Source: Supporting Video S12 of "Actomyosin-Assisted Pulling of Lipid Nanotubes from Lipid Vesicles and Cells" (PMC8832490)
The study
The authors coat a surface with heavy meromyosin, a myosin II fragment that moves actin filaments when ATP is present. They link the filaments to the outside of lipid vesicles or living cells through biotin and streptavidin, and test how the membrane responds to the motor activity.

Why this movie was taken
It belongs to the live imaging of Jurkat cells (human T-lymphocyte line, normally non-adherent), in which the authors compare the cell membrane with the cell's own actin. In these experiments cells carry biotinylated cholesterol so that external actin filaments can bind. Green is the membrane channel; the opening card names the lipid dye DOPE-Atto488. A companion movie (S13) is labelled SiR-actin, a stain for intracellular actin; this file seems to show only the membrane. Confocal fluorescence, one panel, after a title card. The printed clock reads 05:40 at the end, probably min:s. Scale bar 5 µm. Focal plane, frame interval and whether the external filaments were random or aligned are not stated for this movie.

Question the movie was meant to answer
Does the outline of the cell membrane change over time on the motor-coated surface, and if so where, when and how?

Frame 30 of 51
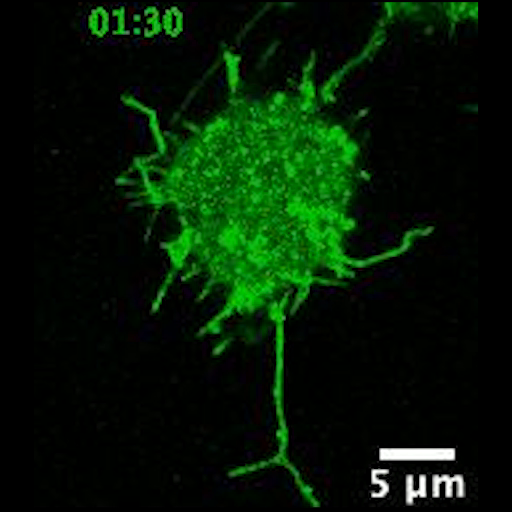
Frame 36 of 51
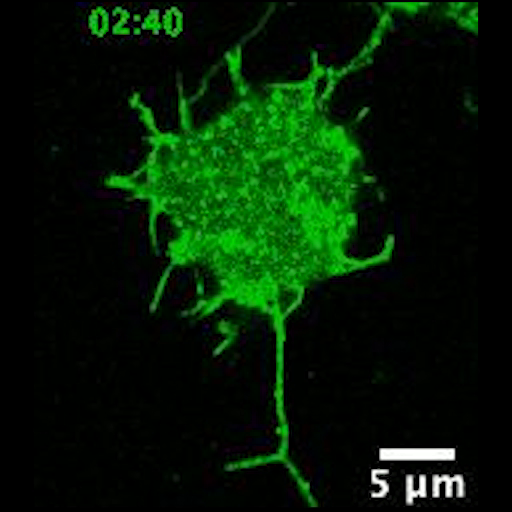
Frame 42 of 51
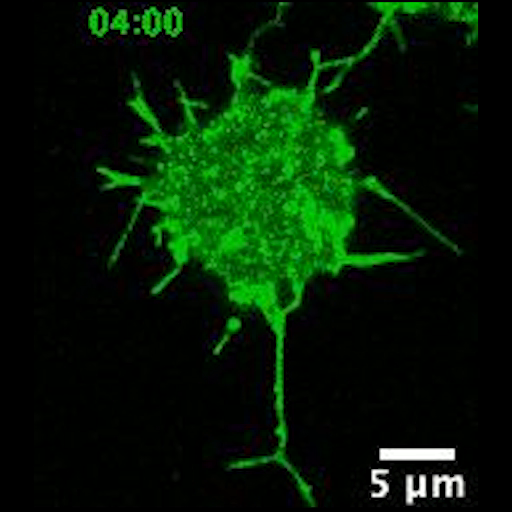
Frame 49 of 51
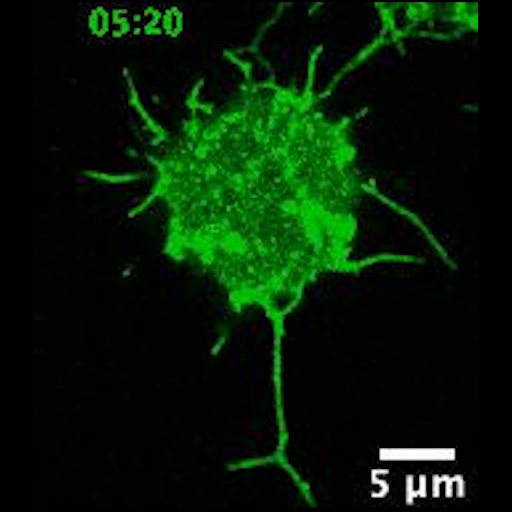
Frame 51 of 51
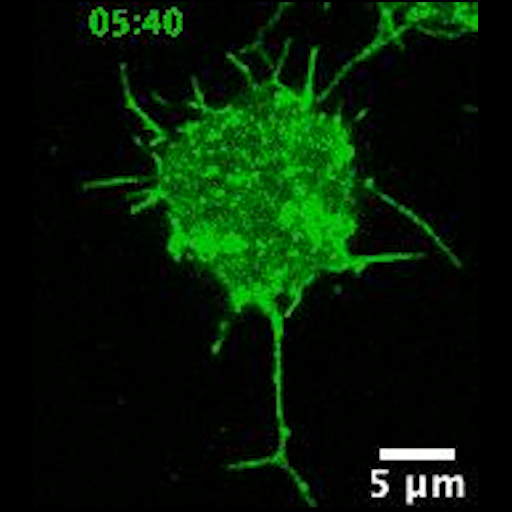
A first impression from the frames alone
Branch retraction stops at nearly its first-seen length and holds for about three minutes. Frames: the branch is about 3.5-4 µm at 01:30, grows to about 6 µm by 02:10, falls to about 3.7 µm by 02:30, and is near 3.5-3.7 µm in most later views to 05:40. The exception is 04:40, when its tip folds and it looks shorter. Established: a free bilayer tube under tension retracts to its junction once its load is released; it has no preferred length. Inference: the branch may have two parts, a proximal part held by a filament of fixed length or a second anchor about 3.6 µm from the fork, and a distal part of bare membrane that was lost. The return to one length, with recovery after folding, suggests a structural stop and not a balance of forces.

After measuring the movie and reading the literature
Retracting membrane tube stops at a fixed spot
In one T cell, a thin membrane side tube pulled out by surface motors grew past a spot, snapped back to it and stayed there for over three minutes, and one tube from an artificial vesicle did much the same, so a stuck point on the surface explains the stop better than an actin rod that ends there.

What could not be tested comes first: no external filaments were imaged with this movie and no tip was released, so the cause of the stop is inferred, from one branch of one cell and one vesicle tube.

The stop is real. The side branch lengthens to 7.1 µm by 02:10, drops from 6.4 to 4.2 µm between 02:20 and 02:30, and in all 17 later frames (190 s) measures 3.91 ± 0.15 µm, with its tip fixed to about 0.1 µm. There is a slight shortening early in the hold. The cell does not drift.

Two details of the first reading fall. The 'first-seen length' is a moment in fast growth, since a nub is visible 10 s earlier. And the tip does not fold at 04:40: the middle is drawn sideways and at 05:00 carries a second tube of about 1.6 µm, gone 10 s later. In the four kinked frames the path is 2-6% longer than the chord, yet the tip moves only 0.1 µm. That suits fluid membrane fastened at its end better than a rod of set length.

The proposed actin core was tested in the SiR-actin companion and came out against. The distal part carried actin while it was long (20.5, off-track maximum 6.4; 3 of 4 frames clear singly), with no drop at the later stop. After retraction the signal ended with the new tip (1.7 beyond it). Four noisy frames carry the first half of that test.

The reader's alternative, a second anchor, fits better. The long branch passed within a pixel of the later stop in 3 of 4 frames, though in frame 31 it missed by 3 px and its direction makes this weak. A measured parallel exists in vesicle movie S4: one tube keeps membrane at one point in 30 of 30 frames, runs past it in two frames in different directions, and ends there again. With no cell cortex present, cellular actin is not needed for such a hold; external filaments remain possible. Not every process behaves so: two other tips in S12 wander, and fork and tip are equally still, which limits the separation of fixed point from fixed length.

The paper's text and Figs 2-4 and S9-S11 do not describe arrest. Motor clusters that withstand tube retraction are known from kinesin-type motors; what is left is an actomyosin example. The side result is SiR signal in a branch beginning about 8 µm from the cell, past the stated 6 µm, unless the dye marks external filaments.

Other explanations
(a) Actin core ending at the plateau length with a bare distal tube that was lost: about 5%. The test that the reader asked for came out against it. S13 signal on the distal part while long is 20.5 (4 frames: 16.6, 30.1, 21.6, 13.7; 3 of 4 above their own off-track 95% level; 0% of off-track lines reach the mean, maximum 6.4). Proximal signal then is 15.7, so there is no drop at the stop. After retraction the proximal part is 20.7 (17 of 17 frames) and the place beyond the tip 1.7 (17% of off-track lines reach it; no 4-frame mean above 7.2). Limits: 4 noisy frames; one earlier off-track bin reached 9.4 ± 4.2; bleed-through was checked on one thin tube only (-1.6 ± 1.5). 
(b) A filament of fixed length moving or breaking with the tube, end bound to the surface: about 10%; overlaps with an anchor. SiR ending at the tip in both states is compatible with it. A flexible filament could bend in kinks, but a tube drawn from the middle is not predicted. 
(c) Balance of motor force and tension without an anchor: about 3%; filaments glide at ~1-2 µm/s here. 
(d) Distal part out of focus: about 2%. No distal membrane returns in 17 frames. Brightness per length rises from 641-740 to 773-999, but total branch signal falls from 60,000-67,000 to 39,000-51,000, so membrane left the branch or the view.

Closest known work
PMC4557341 (opened by passages), nearest: KIF1A tubes from GUVs; says, citing Ncd work, that motor clusters along a tube can withstand retraction, and shows rescued retractions. Same: a partial retraction caught by attachments along the tube. Differs: microtubule motors, slow backward motion (~4 nm/s), no minutes-long hold at one point with return to it. Left as new: a hold of this kind in actomyosin-pulled tubes, one cell branch and one GUV tube. 
PMC6494787 (opened): nonfunctional HMM heads obstruct actin sliding; a candidate anchor, no membrane. 
PMC13578904 (opened): actin grows and retracts in cycles inside tethers from axons; there the tube length is held and the actin moves. 
PMC12056559, PMC4995457 (not opened; openings only): pinned filaments simulated; actin breakage in HMM assays. 
PMC8832490 (source, opened): no arrest described.

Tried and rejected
First skeleton tracker put the fork inside the branch and failed on frames 28-29; replaced. First S4 tracker failed; a median-filtered connected-component tracker worked, except that it lost the tube end in frames 51 and 54, where signal at the point was still present. Kymographs of other processes were confounded by crossing structures. Tip-fork correlation did not separate fixed point from fixed length. Frames 27-29 are in the title fade and were not used for intensity. My earlier statements of 'off-track about 0', a brightening to 906-999 and a second tube of about 2 µm were too favourable and are corrected here.

